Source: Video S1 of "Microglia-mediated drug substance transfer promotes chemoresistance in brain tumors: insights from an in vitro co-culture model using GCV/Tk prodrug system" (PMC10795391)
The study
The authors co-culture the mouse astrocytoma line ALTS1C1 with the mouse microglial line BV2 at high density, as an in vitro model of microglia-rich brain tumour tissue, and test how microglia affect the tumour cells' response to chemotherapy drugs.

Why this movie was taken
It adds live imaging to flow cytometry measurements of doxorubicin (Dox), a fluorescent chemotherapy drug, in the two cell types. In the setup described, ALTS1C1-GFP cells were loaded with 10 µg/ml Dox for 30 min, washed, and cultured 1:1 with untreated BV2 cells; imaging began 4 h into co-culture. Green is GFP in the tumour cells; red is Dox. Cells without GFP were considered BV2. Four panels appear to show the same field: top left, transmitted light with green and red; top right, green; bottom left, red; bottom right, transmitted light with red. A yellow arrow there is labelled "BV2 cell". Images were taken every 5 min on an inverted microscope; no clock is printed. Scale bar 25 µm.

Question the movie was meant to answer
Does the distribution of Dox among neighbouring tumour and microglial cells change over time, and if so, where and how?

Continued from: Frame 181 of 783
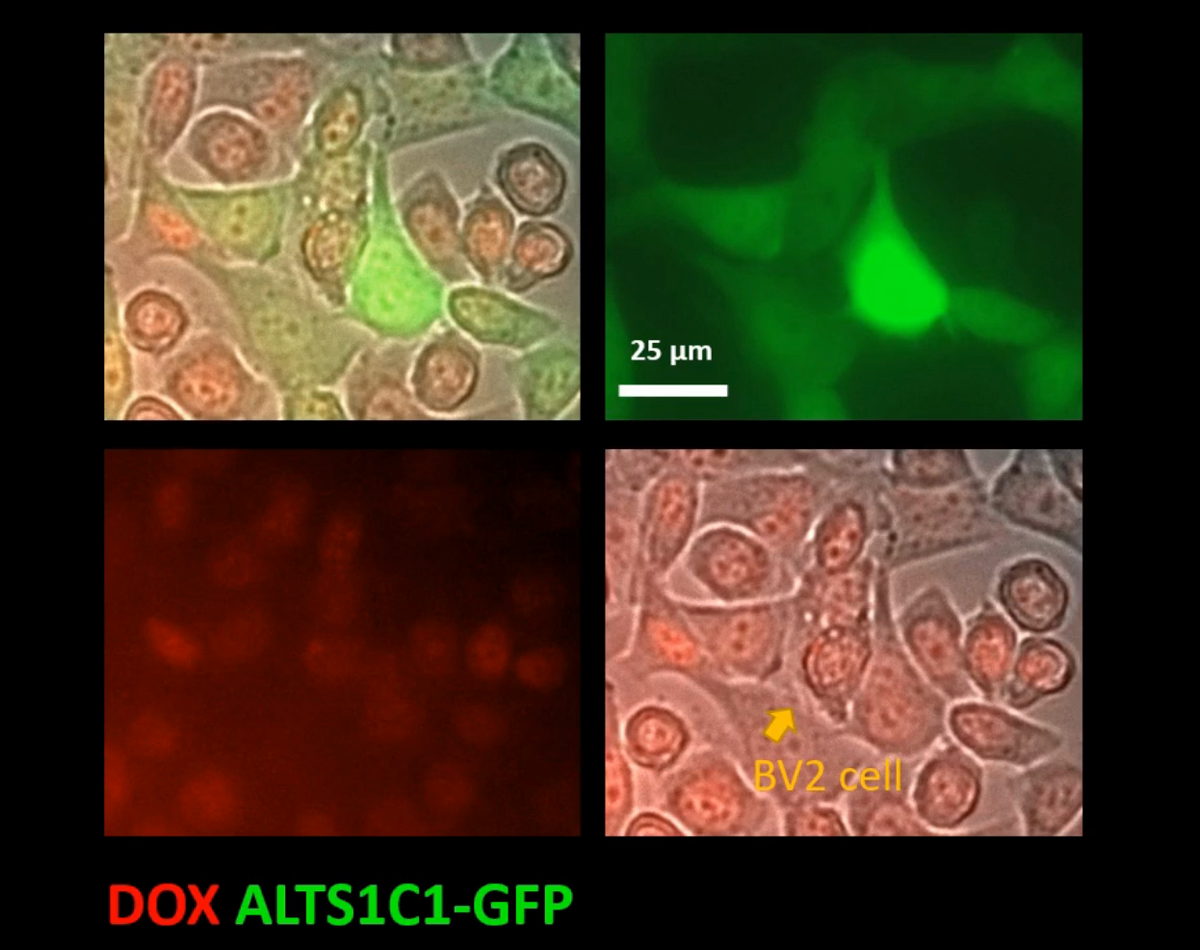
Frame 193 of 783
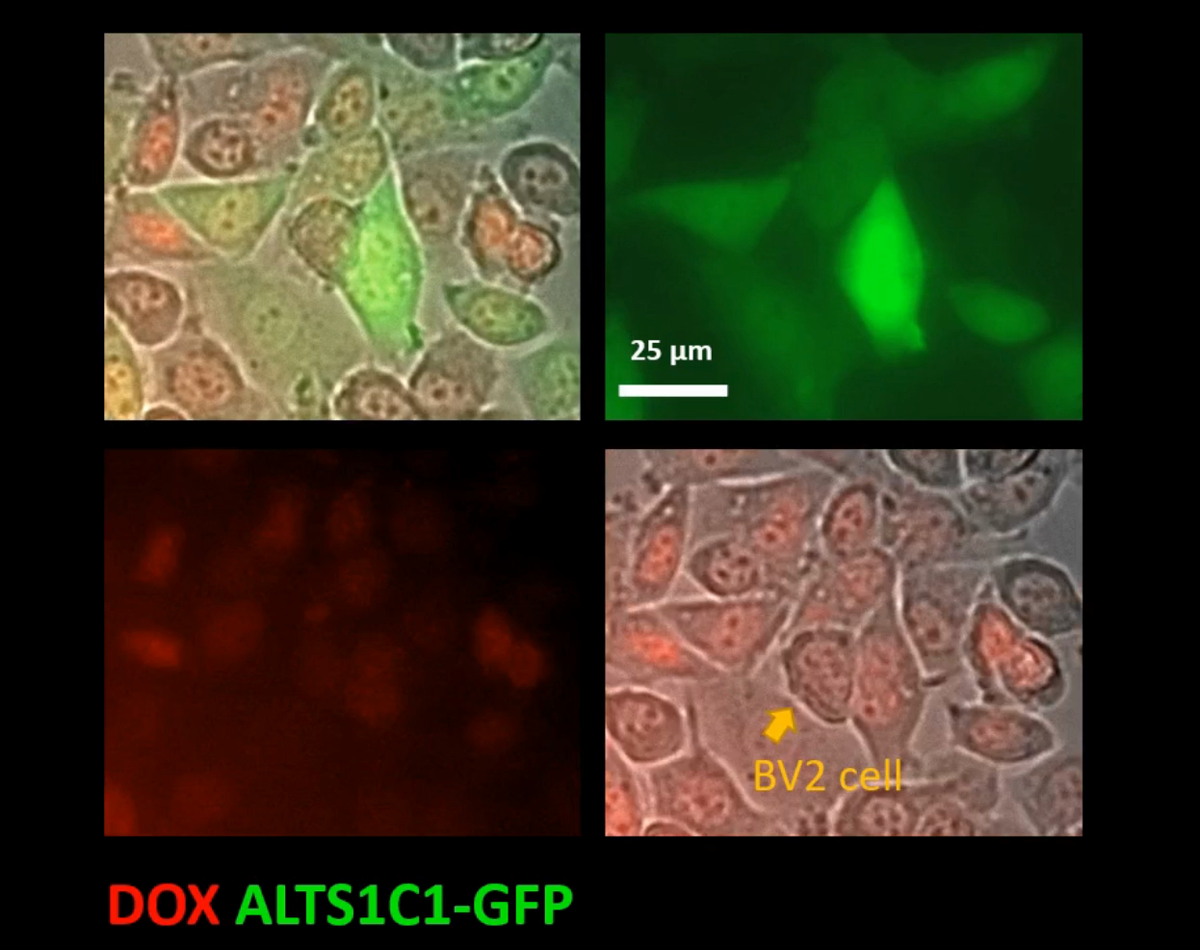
The cells have probably not undergone a sudden reorganisation; the recording seems to have restarted. Within one imaging step per view, the bright ALTS1C1 cell jumps from teardrop back to spindle, the arrowed BV2 cell from compact to broad against its flank, and the strongly Dox-positive pair from separated back to tightly apposed. That is the arrangement described in the first note, and every neighbour shifts together, so the drop in BV2 Dox should not be read as efflux. The sequence held 16 successive images, about 75 min if every 5 min acquisition is shown.

This sets the start against the end. The BV2 cell starts broad, with weak, diffuse Dox, and ends smaller, granular and about 1.5 times as Dox-positive above the local haze. The brighter haze at the end therefore does not account for all of the gain, and modest uptake fits; compaction and focus could still explain part of it.

After the jump, the bright tumour cell withdraws a thin side process while its lower end forms a small foot, probably actin-driven repositioning. It keeps its GFP, and the BV2 cell shows no discrete engulfed GFP fragment.

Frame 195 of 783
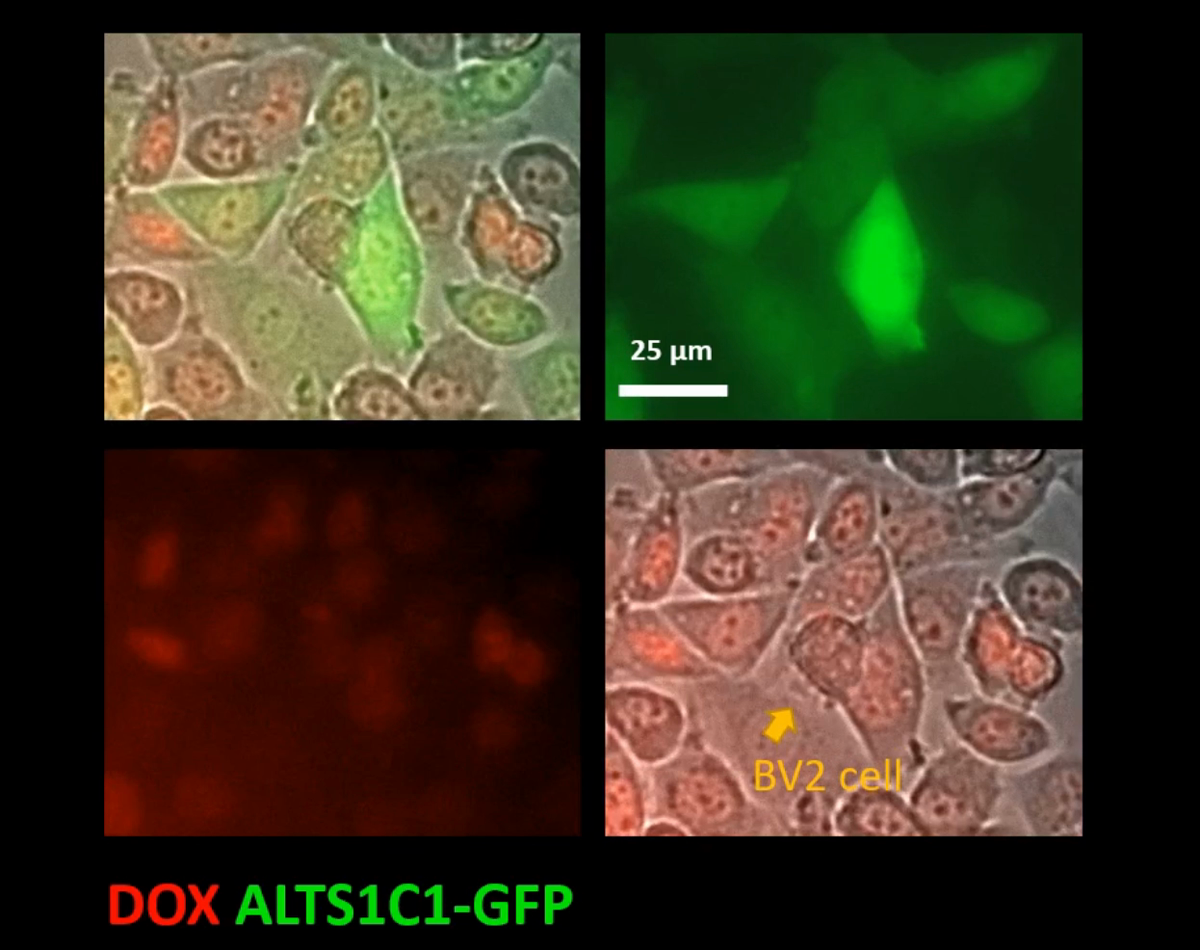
The arrowed BV2 cell slides and reshapes along the bright ALTS1C1 cell without clearly gaining drug. Its broad oval body shifts toward the tumour cell's apex, and its lower end tapers onto the flank, probably through actin-driven crawling while its adhesions turn over. The GFP views are unchanged because they had already reached this moment, so this is probably a single imaging step.

Dox in the BV2 cell remains weak and diffuse. Its slightly warmer interior comes with more haze across the field and closer overlap with the drug-bearing tumour cell, so it does not show uptake. A small Dox patch stays in place while the BV2 edge moves toward it, suggesting that it belongs to the adjoining cell above. If this is the edge spot described earlier, placing it in a BV2 lysosome becomes less likely.

The tumour cell and the strongly Dox-positive pair keep their nuclear drug.

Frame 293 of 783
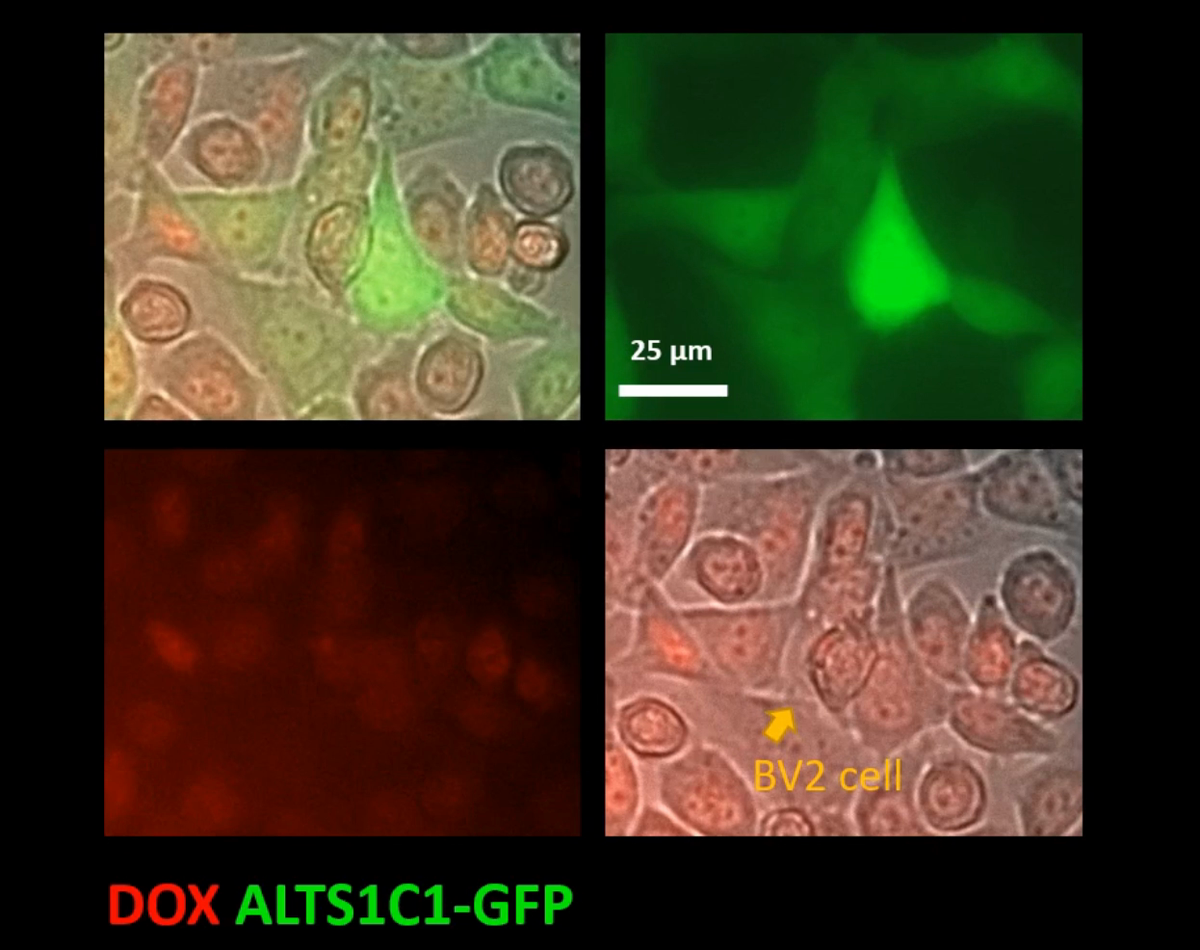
The arrowed BV2 cell first rounds up, then stretches along the bright ALTS1C1 cell. This is probably a replay of the opening sequence, so it adds detail on the order of events but no independent evidence of transfer. The BV2 cell's sharp rim and grainy interior appear before the tumour cell withdraws its foot, broadens its base and docks against the dimmer GFP neighbour, probably through actin remodelling and new adhesion.

Dox in the BV2 cell climbs gradually, together with several other weakly loaded, GFP-poor cells, then drops in a single step when nuclei elsewhere also dim and the focus shifts. The optics explain the fall; the steady rise before it fits slow uptake, with rounding as a contributor. The small Dox spot begins at the upper rim, falls inside it within about two steps, and then moves down as the cell settles. It could have been captured, but GFP from the dim cell above covers the same place, so overlap remains possible.

The strongly Dox-positive pair separates and one cell becomes refractile, both retaining drug. No discrete GFP-bearing fragment is visible in the BV2 cell, although the overlying dim-GFP cell would hide one in its upper half.

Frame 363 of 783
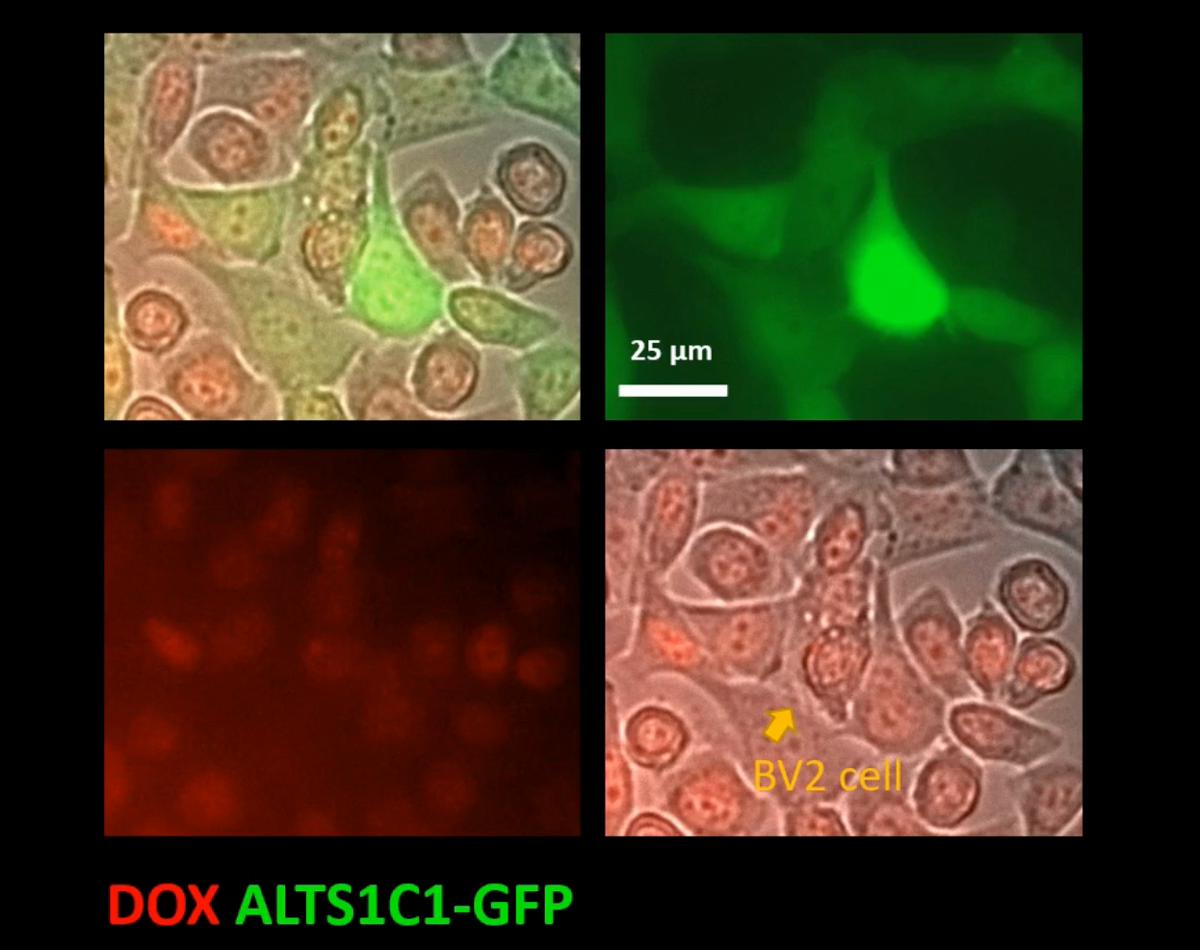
The arrowed BV2 cell contracts into a compact, granular body while staying attached to the bright ALTS1C1 cell, and its Dox rises slowly. This probably still belongs to the replay, so it refines the order of events without adding independent evidence. The BV2 cell becomes grainy and draws out a lower tip first; the Dox spot at its upper rim persists throughout, alongside a diffuse patch over the cell body that gains about a quarter above the local haze. GFP-poor cells to its lower left, beyond the tumour cell and at the right of the field gain as much or more, while the moderately loaded GFP-positive tumour nuclei change little. This favours slow uptake over a mere focus shift, though compaction may add to it. Refractile granules at its junction with the cell above, probably vesicles or lipid droplets, have no matching bright Dox.

The tumour cell thins its apex and rounds its base, leaving fine retraction fibres but keeping its GFP. In the strongly Dox-positive pair, the refractile cell repeatedly rounds and relaxes with drug retained. No discrete GFP-bearing fragment is visible in the BV2 cell.

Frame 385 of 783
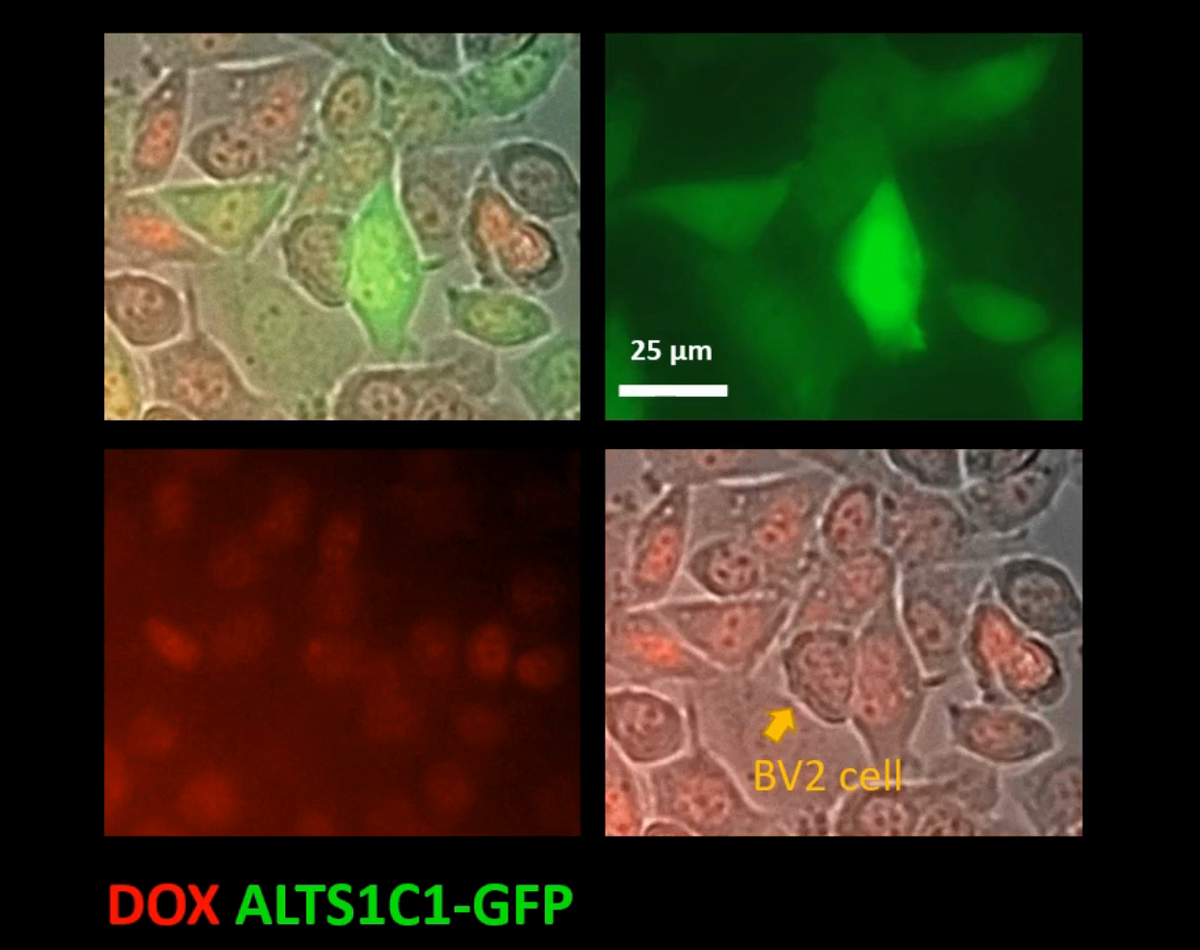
The cells have not undergone an abrupt change: the recording has restarted a second time. The bright ALTS1C1 cell snaps from teardrop to spindle, the arrowed BV2 cell from compact and granular to broad and smooth, and the Dox-rich pair becomes tightly apposed again. The GFP view then repeats the withdrawal of a side process and the formation of a lower foot, so the previous cycle was indeed a replay. The Dox-only view still shows the end state.

Setting end against start again, the BV2 cell is not alone in becoming more Dox-positive. Several initially pale, GFP-poor cells do too, including the round one to its lower left, which about doubles above the local haze. This fits drug entering poorer cells, perhaps through the medium. The strongest pair looks dimmer, but it lost that signal mainly in the single step when focus changed and did not keep fading, so it does not show where the drug came from. No discrete GFP-bearing fragment in the BV2 cell points to engulfment.

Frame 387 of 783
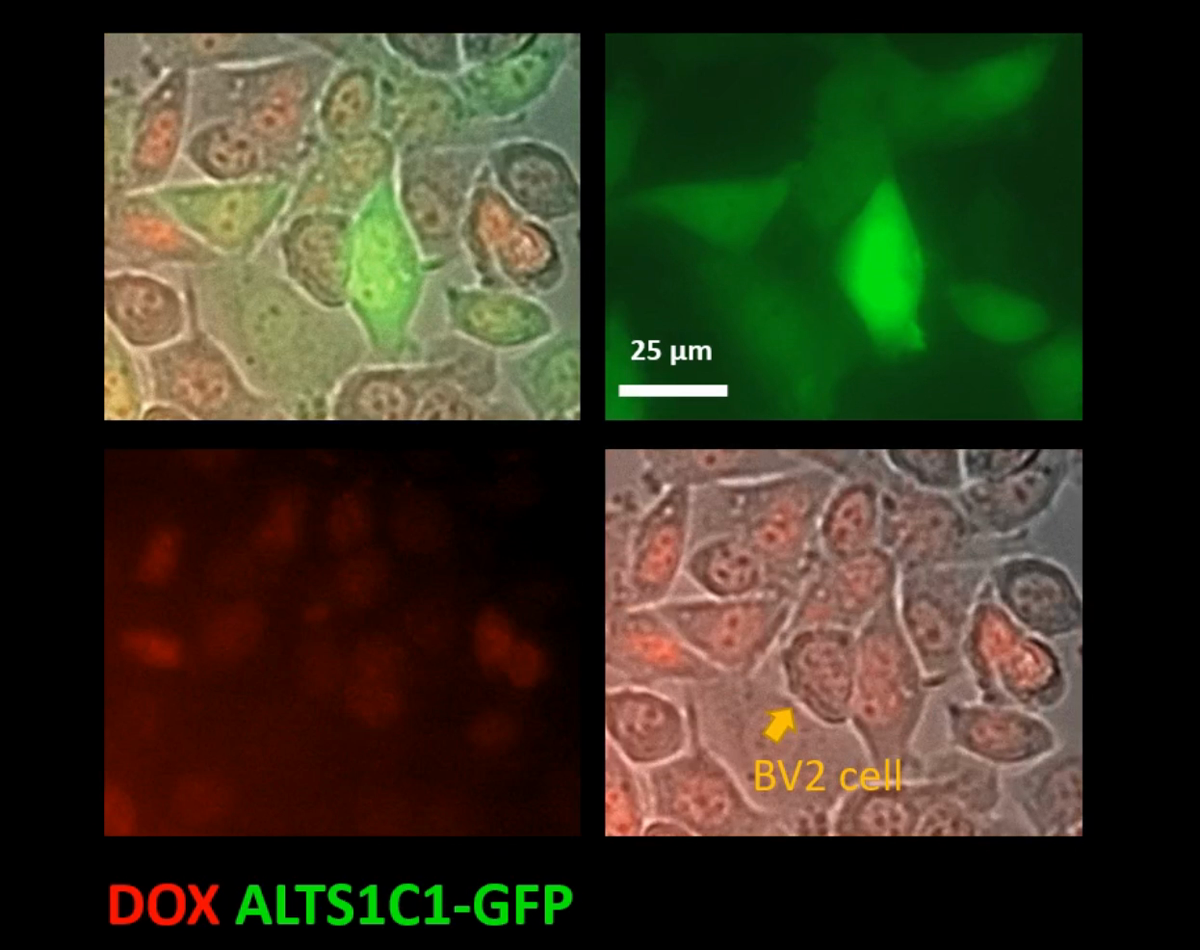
Dox is carried by more cells at the end of the recording than at the start. The Dox-only view has now restarted too, so its sudden darkening is not drug loss. At the start, the arrowed BV2 cell stands out only weakly from background, while the bright ALTS1C1 nucleus beside it is distinct. By the end, the BV2 cell carries a stronger diffuse patch. The spot at its rim is not new: it is already present at the start, just above the cell. Dox also emerges in initially faint GFP-poor cells to the BV2 cell's lower left and beyond the bright tumour cell, roughly doubling above local haze.

An even haze should mask cells, not make selected ones stand out, and GFP-positive nuclei do not show this rise. Net uptake by the poorer cells, by release through the medium or by local exchange, is therefore supported. The bright tumour cell's nucleus looks more diffuse at the end, but it changed in the single step when focus shifted, so this is not evidence of drug loss. Compaction could still contribute, and some recipients may be dim tumour cells. Nothing here separates contact from diffusion.

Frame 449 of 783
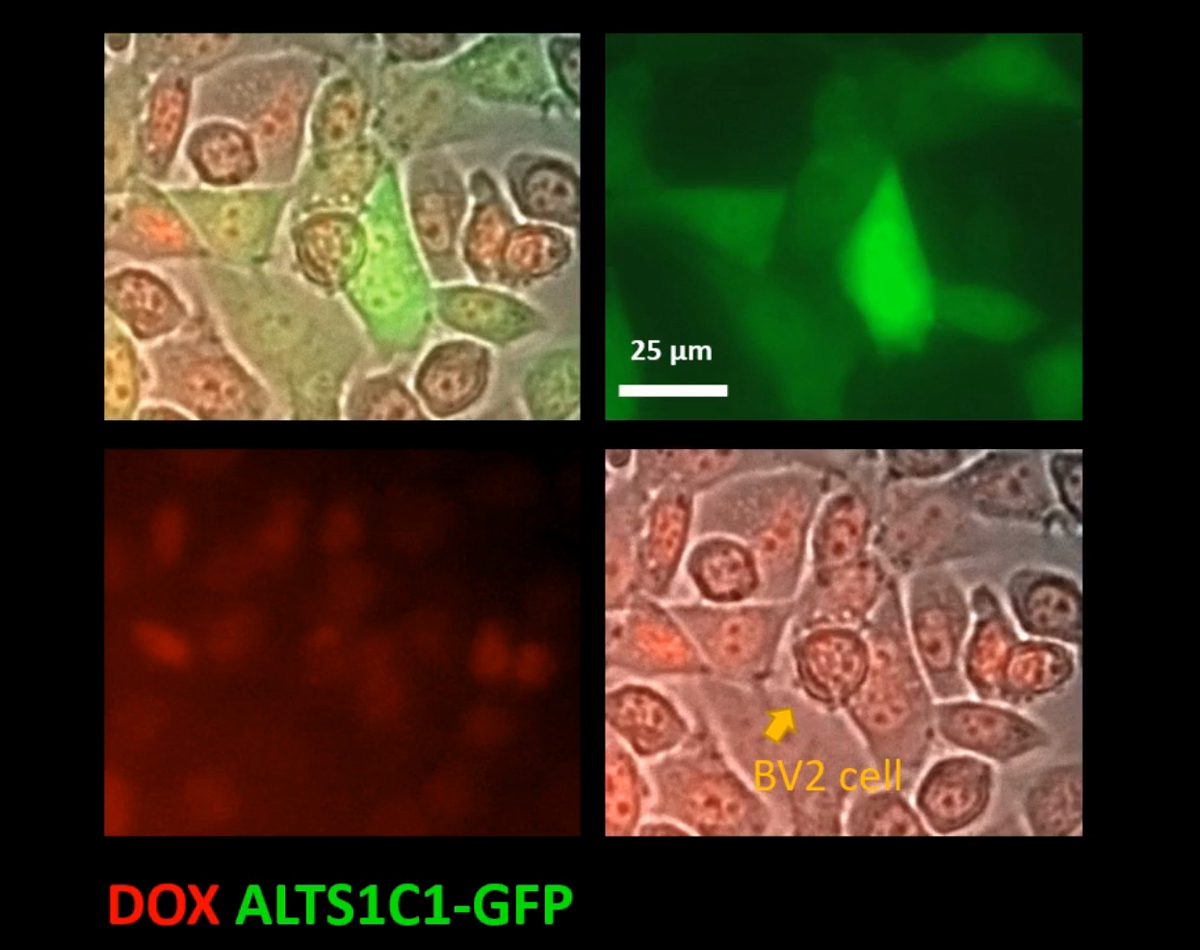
The arrowed BV2 cell crawls up the bright ALTS1C1 cell's flank, then contracts into a compact, ruffled body against the cell above. Judging by the matching shapes, this is the opening sequence replayed again, so it clarifies order without adding independent evidence. The climb and tapering come first, then rounding. Only towards the end does the tumour cell's base dock against its dimmer GFP neighbour.

A small Dox patch first lies outside the BV2 cell, beside the cell above. The BV2 cell moves up to it, and the spot then sits just inside its upper rim. This makes capture of drug-bearing material at the contact plausible, though overlap with the dim-GFP cell above would look the same, and the bright tumour cell need not be its source.

The BV2 interior gains Dox gradually beyond that spot, by about half above the local haze. Another GFP-poor cell, beyond the bright tumour cell, gains at least as much without rounding up, so thickness cannot be the whole explanation, although it probably contributes in the BV2 cell. No discrete GFP fragment is visible inside the BV2 cell.

